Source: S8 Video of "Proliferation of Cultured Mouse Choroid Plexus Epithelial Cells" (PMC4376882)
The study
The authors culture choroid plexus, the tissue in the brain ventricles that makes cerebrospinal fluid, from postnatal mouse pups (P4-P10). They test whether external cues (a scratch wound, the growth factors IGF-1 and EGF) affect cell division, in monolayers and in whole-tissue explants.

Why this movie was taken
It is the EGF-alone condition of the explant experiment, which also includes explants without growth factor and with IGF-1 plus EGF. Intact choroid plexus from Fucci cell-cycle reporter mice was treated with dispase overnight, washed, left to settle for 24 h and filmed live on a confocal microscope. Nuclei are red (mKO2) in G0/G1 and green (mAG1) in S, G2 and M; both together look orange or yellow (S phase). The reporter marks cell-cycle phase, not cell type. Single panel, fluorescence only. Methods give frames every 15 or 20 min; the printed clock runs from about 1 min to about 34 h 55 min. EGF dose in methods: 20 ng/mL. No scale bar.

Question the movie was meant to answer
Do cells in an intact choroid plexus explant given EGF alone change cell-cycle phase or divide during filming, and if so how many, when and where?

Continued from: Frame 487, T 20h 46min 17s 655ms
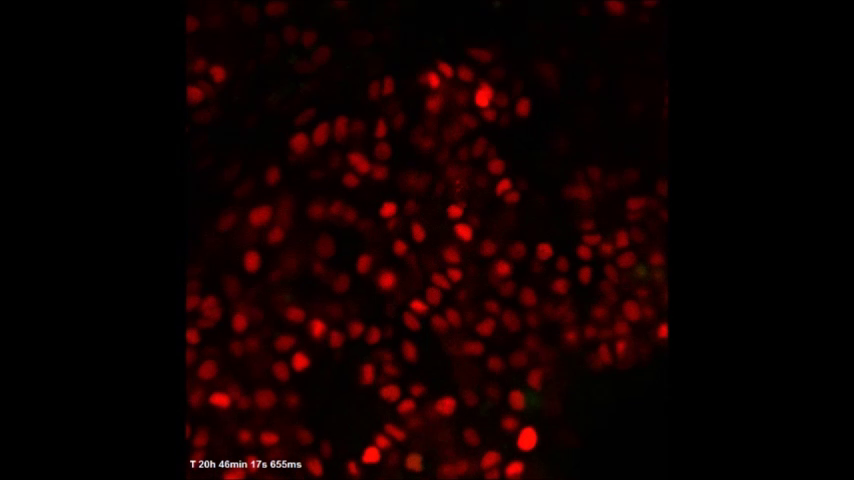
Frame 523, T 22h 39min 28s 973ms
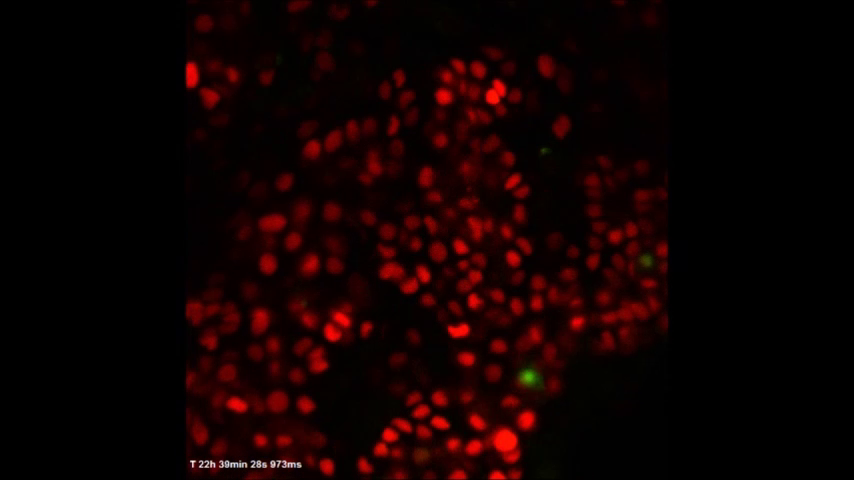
Two cells now look most like cells in S or G2, with mAG1 outweighing mKO2. The one at the lower-right margin regains mAG1 to 22 h 11 min, then becomes bright with a compact core by 22 h 39 min, so its earlier fading was more likely defocus than loss of the cell. Much of that last jump coincides with a large focus shift. Fainter mAG1 around the core tapers to a point on one side, so it probably fills part of the cell body rather than being blur alone; a leaky, dying cell could look like this too. The inner right-lobe cell strengthens more gradually: its mAG1:mKO2 ratio doubles from about 0.5 to 1.2 while mKO2 stays flat, the balance shift expected as geminin-based mAG1 is spared. Focus would dim or brighten both probes, so this gain is probably real accumulation. Its mKO2-weighted neighbour is lost at the field edge.

The double-positive nucleus at the bottom persists until 22 h 11 min, then dims in both channels during that shift, so its progression is unresolved.

Nearly all other cells remain in G0/G1, without a clear mitotic figure or separating daughters. The central folds deform abruptly after 22 h 11 min: the cleft widens, different nuclei sharpen, and the large round central nucleus disappears without gaining mAG1, probably by leaving focus.

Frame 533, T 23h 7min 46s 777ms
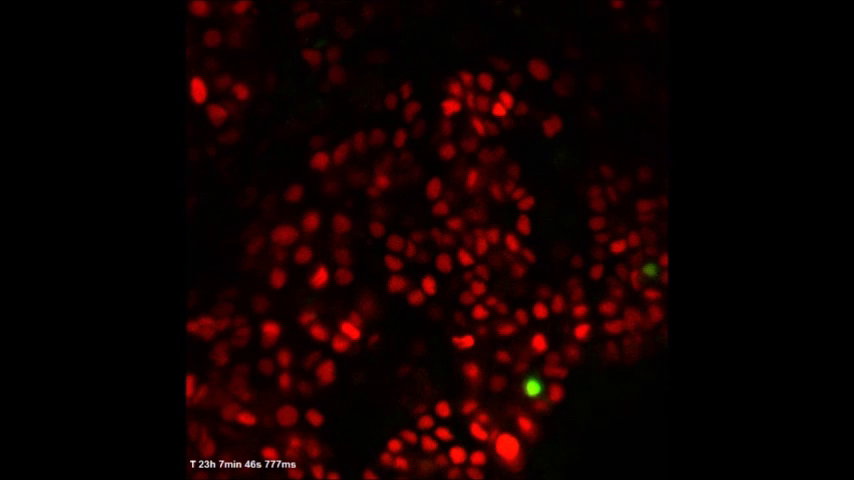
The cell at the lower-right margin is now very probably in S phase or later, the strongest case so far. Over these 28 minutes it becomes a bright, sharply bounded mAG1 body of nuclear size. mKO2 is still present in it, at about the level of an ordinary neighbour, so Cdt1-based mKO2 has not been fully destroyed; a cell partway through S phase fits better than one deep in G2. Much of the sudden gain is probably sharper focus, since both probes brighten together and real accumulation is slower. A faint tapered extension of mAG1 still leaves the nucleus on the margin side, so some probe lies in the cell body. Its roundness could precede mitosis, but I see no metaphase plate or daughters.

The right-lobe cell also gains a clearer, rounder outline, and its mAG1:mKO2 ratio rises further, to about 1.4. It moves with its neighbours, so it probably belongs to the tissue and is cycling too. The double-positive cell at the bottom is barely visible and remains unresolved.

Nearly all other cells stay in G0/G1. The left folds shift more than the right, and nuclei bordering the cleft fade without gaining mAG1, consistent with continuing deformation through focus.

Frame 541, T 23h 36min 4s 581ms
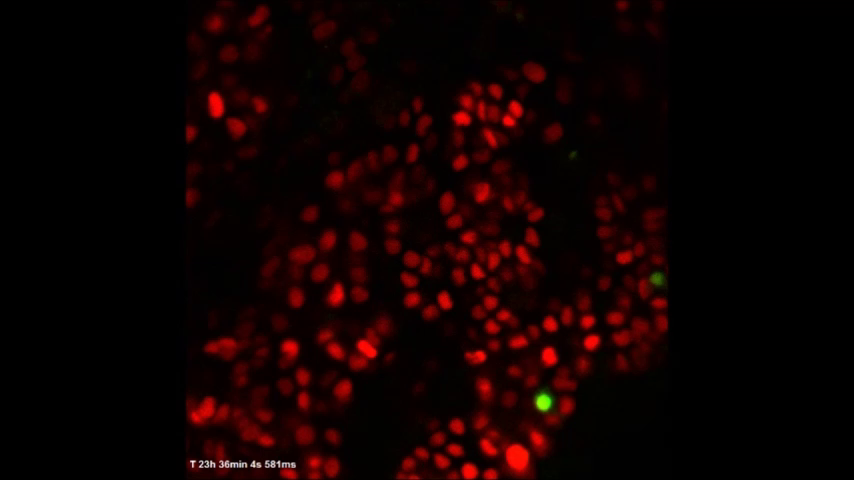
The cell at the lower-right margin is still very probably in S phase or later. Its mAG1 stays bright and compact, with mKO2 still at about its previous level, while it travels with its neighbours, so the signal is not a one-frame focus effect. This fits geminin-based mAG1 remaining protected while APC/C-Cdh1 is off. If the cell had entered mitosis, nuclear envelope breakdown should spread mAG1 through the cell, and mitotic exit should destroy it. The bright signal is still confined to a nucleus, with only a faint trace in the cell body, and there are no daughters, so its roundness alone is weak evidence of approaching division.

The right-lobe cell keeps shifting from mKO2 toward mAG1, with the ratio now about 1.7. A steady shift in balance over several frames is hard to explain by focus and supports progression through S phase. The unresolved double-positive cell at the bottom is no longer identifiable, probably carried out of view by the downward drift.

Nearly all other cells remain in G0/G1. The lobed and rod-shaped nuclei beside the cleft keep their shape and mKO2, so neither is dividing. The left folds again move farther than the right, so deformation continues.

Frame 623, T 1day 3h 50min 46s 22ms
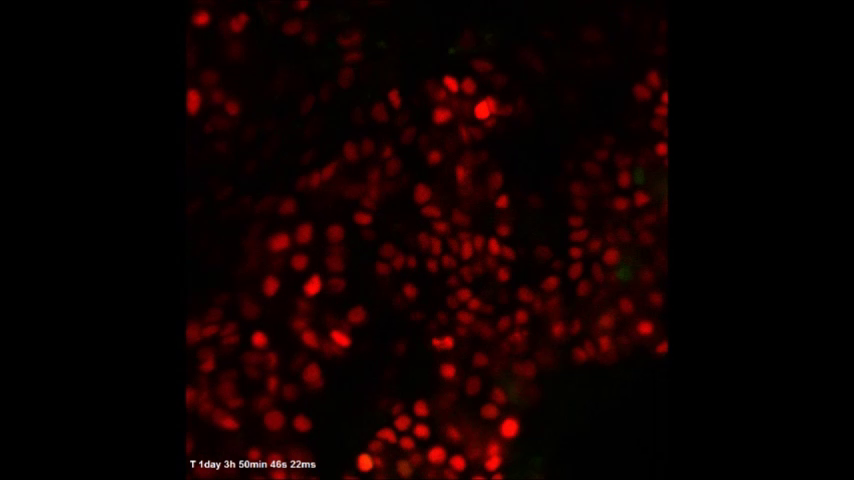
The strongest S-phase candidate, at the lower-right margin, loses its mAG1 without completing a visible division. It stays bright at 24 h 4 min, falls by half at 24 h 33 min, fluctuates and is almost gone by 27 h 50 min. A nuclear core remains throughout most of this, and fainter mAG1 fills the cell body and a tapered process reaching toward the margin from 24 h 4 min to 27 h 22 min. Nuclear envelope breakdown could release mAG1, but more than three hours in this state, with a core still present and no daughters, is not a normal mitosis. A leaking or dying cell, or a stromal or macrophage-like cell with a process, seems likelier, with focus adding the fluctuations.

A neighbouring G0/G1 cell probably dies. Its bright mKO2 nucleus becomes notched at 26 h 25 min, breaks into several pieces by 26 h 54 min and then fades, resembling apoptotic fragmentation.

The right-lobe cell's mAG1:mKO2 ratio climbs to about 3 by 26 h 54 min, the clearest run through S phase so far, before it blurs and dims. A second mAG1 nucleus appears above it from about 25 h and strengthens slowly. At the bottom of the lower lobe, the double-positive cell returns from 24 h 33 min as drift brings it back, and a bright mKO2 nucleus at the end of the row lining the cleft becomes double-positive, its mAG1 nearly doubling by 27 h 50 min. Nearly all other cells remain in G0/G1.

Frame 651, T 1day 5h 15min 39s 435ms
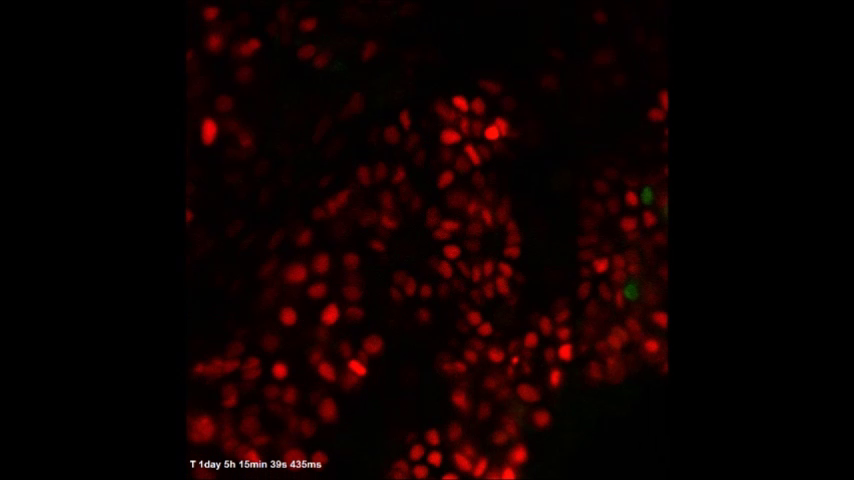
Two cells in the right lobe are now the best-supported S/G2 pair. Both hold mAG1 with little mKO2, and both are compact, nucleus-sized bodies by 29 h 15 min. The upper one has strengthened at every step since 27 h 50 min, its mAG1:mKO2 ratio roughly doubling to 2.5 while its mKO2 and its neighbours stay steady, so this is real geminin-probe accumulation. The lower cell's earlier dimming looks like defocus, since it brightens again as the explant shifts. They are two separate cells, not daughters: the upper one arose while the lower was still bright.

Two less advanced cells are also visible. The bright mKO2 nucleus lining the cleft at the bottom of the lower lobe gains more mAG1 and is clearly double-positive by 28 h 47 min, as at the G1/S boundary, before the last shift carries it and its mixed neighbour out of view. A dim mixed nucleus near the right lobe's lower margin is detectable from 28 h 19 min.

Nearly all other cells stay in G0/G1, with no division. The rod-shaped nucleus beside the cleft mimics a metaphase plate but keeps mKO2 and its shape, and the dumbbell-like one across the cleft also holds its form until it dims in the final shift. A tiny bright mKO2 body in the lower lobe lies where the fragmented nucleus was, so it is probably a remnant of that apoptotic cell. The former lower-right candidate is only a faint smudge.

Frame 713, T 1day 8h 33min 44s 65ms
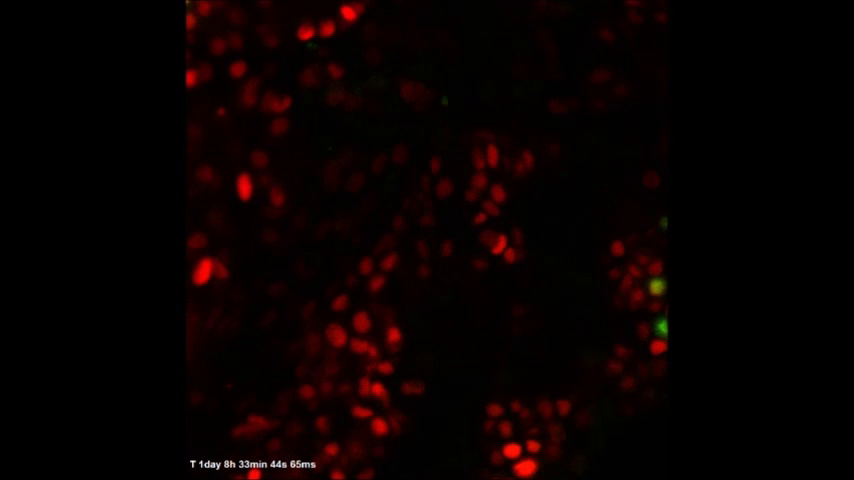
The right lobe now holds several cells that look past G1. The lower of the earlier pair keeps mAG1 through every shift and is brighter at 32 h 34 min. The upper one holds mAG1 through 32 h 5 min, but the drift has carried it to the field edge. Just outside it, another nucleus becomes brightly double-positive at the field edge between 31 h 9 min and 32 h 5 min, then leaves view. Between the pair, a nucleus with hardly any mAG1 at 31 h 37 min is faintly mixed at 32 h 5 min and brightly double-positive now, as in early S phase when geminin-based mAG1 accumulates before Cdt1-based mKO2 is destroyed. Its jump coincides with a focus change, but its mAG1:mKO2 ratio also rises several-fold, so a nucleus newly in focus or overlap of two is the main alternative. The dim mixed nucleus near the lobe's lower margin blurs away after 30 h 12 min. The cluster suggests local cycling, but EGF cannot be credited without controls.

Nearly all other cells remain in G0/G1, without division. Nuclei around the central cavity disappear without gaining mAG1, mostly after 31 h 9 min, so folds are probably leaving the focal plane. Beside it, a nucleus looks two-lobed by 32 h 5 min, then dims without separating or gaining mAG1, arguing against mitosis. The possible pyknotic remnant is gone by 30 h 12 min, cleared or defocused.

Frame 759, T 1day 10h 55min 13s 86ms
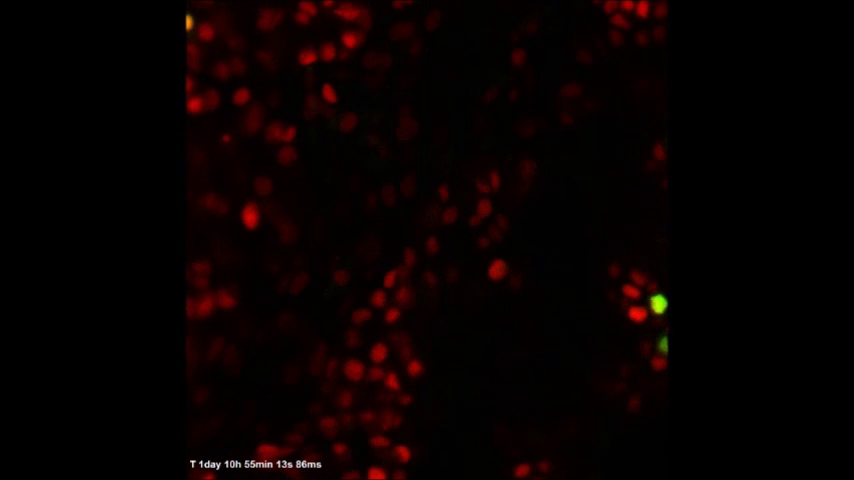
The middle right-lobe cell is now the brightest mAG1 nucleus in the explant. Its double-positive nucleus gains mAG1 relative to mKO2 between 33 h 30 min and 33 h 58 min, then stays very bright through 34 h 26 min and 34 h 55 min. mKO2 does not fall: it rises as well, so sharper focus adds to both, and the cell has not yet visibly begun to destroy its Cdt1-based probe. High levels of both in one compact outline fit early S phase, when APC/C-Cdh1 is off and geminin-based mAG1 builds up first. Below it, the mAG1-positive cell persists, partly cut off by the field edge. The upper one sharpens at 33 h 30 min, then fades by 34 h 55 min without visible daughters, probably leaving focus.

Another candidate, double-positive, slides in at the upper-left edge from about 33 h 30 min and drifts with the tissue, so its history is unknown.

Nearly all other cells remain in G0/G1, and the crescent-shaped pair in the central strand gives way to one round mKO2 nucleus, probably through focus shift. Only about half as many nuclei are in focus as at the start, so late events are undercounted. The filming ends with a few late S/G2 candidates, mostly clustered, and no visible division. EGF alone may permit rare S-phase entry, but cannot be credited without controls.

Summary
Choroid plexus is a folded, fluid-secreting epithelium over vascular stroma, and Fucci reports its cells' cycle phase through timed protein destruction: Cdt1-based mKO2 survives in G0/G1, geminin-based mAG1 from S phase into mitosis. Here, nearly all cells stayed in G0/G1 for 35 h. A right-edge nucleus gained a little mAG1 from about 6 to 10.5 h, then lost it. One lower-lobe cell, followed continuously, became mixed from 14 h, was brightest at 23-24 h with some mKO2 left, then lost mAG1 by 28 h. In the right lobe, one cell's mAG1:mKO2 ratio rose from about 0.5 at 21 h to 3 at 27 h, and a second's from 0.5 to 2.5 between 25 and 29 h. These shifts in balance, which focus cannot easily produce, fit APC/C-Cdh1 inactivation followed by loss of mKO2. The delay resembles the 12-20 h latency of quiescent mammary epithelium after wounding (PMC3774768). Meanwhile the folds deformed and drifted, clefts widened, and in-focus nuclei fell by about half, mostly without gaining mAG1.

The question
Yes for phase change, no for visible division. About eight cells among roughly 230 starting nuclei became clearly double-positive or mAG1-dominant: one at the lower-right margin (from 14 h), two at the bottom of the lower lobe (19 h 49 min-28 h 47 min and 24 h 33 min-28 h 47 min), four in the right lobe (from 18, 25, 31 and 32 h) and one entering at the upper-left edge (from about 33 h 30 min). Four or five weaker ones came and went. I saw no metaphase or separating daughters; drift, focus changes and 28-minute sampling mean divisions could be missed. In the companion explant without growth factor, no nucleus became persistently mAG1-positive over the same 35 h, whereas with IGF-1 plus EGF mixed nuclei were visible by about 4 h and more cells carried mAG1. EGF alone therefore seems to permit rare, late S-phase entry, but with one film per condition this is suggestive only.

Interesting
1. Four late S/G2 cells lie close together in the right lobe. They may share a local niche, stretch or injury signal, or be stromal. Clustering is visible, but a few cells could coincide by chance; moderate-to-low confidence. Test with spatial statistics across explants, EdU, and epithelial (transthyretin), endothelial and stromal markers.

2. The marginal cell held strong nuclear mAG1, then carried it faintly through its cell body and a tapered process for more than three hours while it faded, without daughters. In the IGF-1 plus EGF film two cells do the same more strongly, with mAG1 filling the cell for hours. A stalled mitosis, ruptured nuclear envelope, slow death, or simple overspill in a process-bearing stromal cell could explain it; the spread is clear, its cause is not. Test with z-stacks, chromatin and lamin labels, a caspase reporter and cell-type markers.

3. The central folds opened and emptied of in-focus nuclei, while one mKO2 nucleus near the marginal cell fragmented at 26-27 h, leaving specks until about 29.7 h. Dispase-weakened adhesion, contraction or cell loss could link these; the deformation is certain, its cause is not. Test with drift-corrected volumes, untreated tissue, blebbistatin and death dyes, asking whether nearby loss precedes S-phase entry.

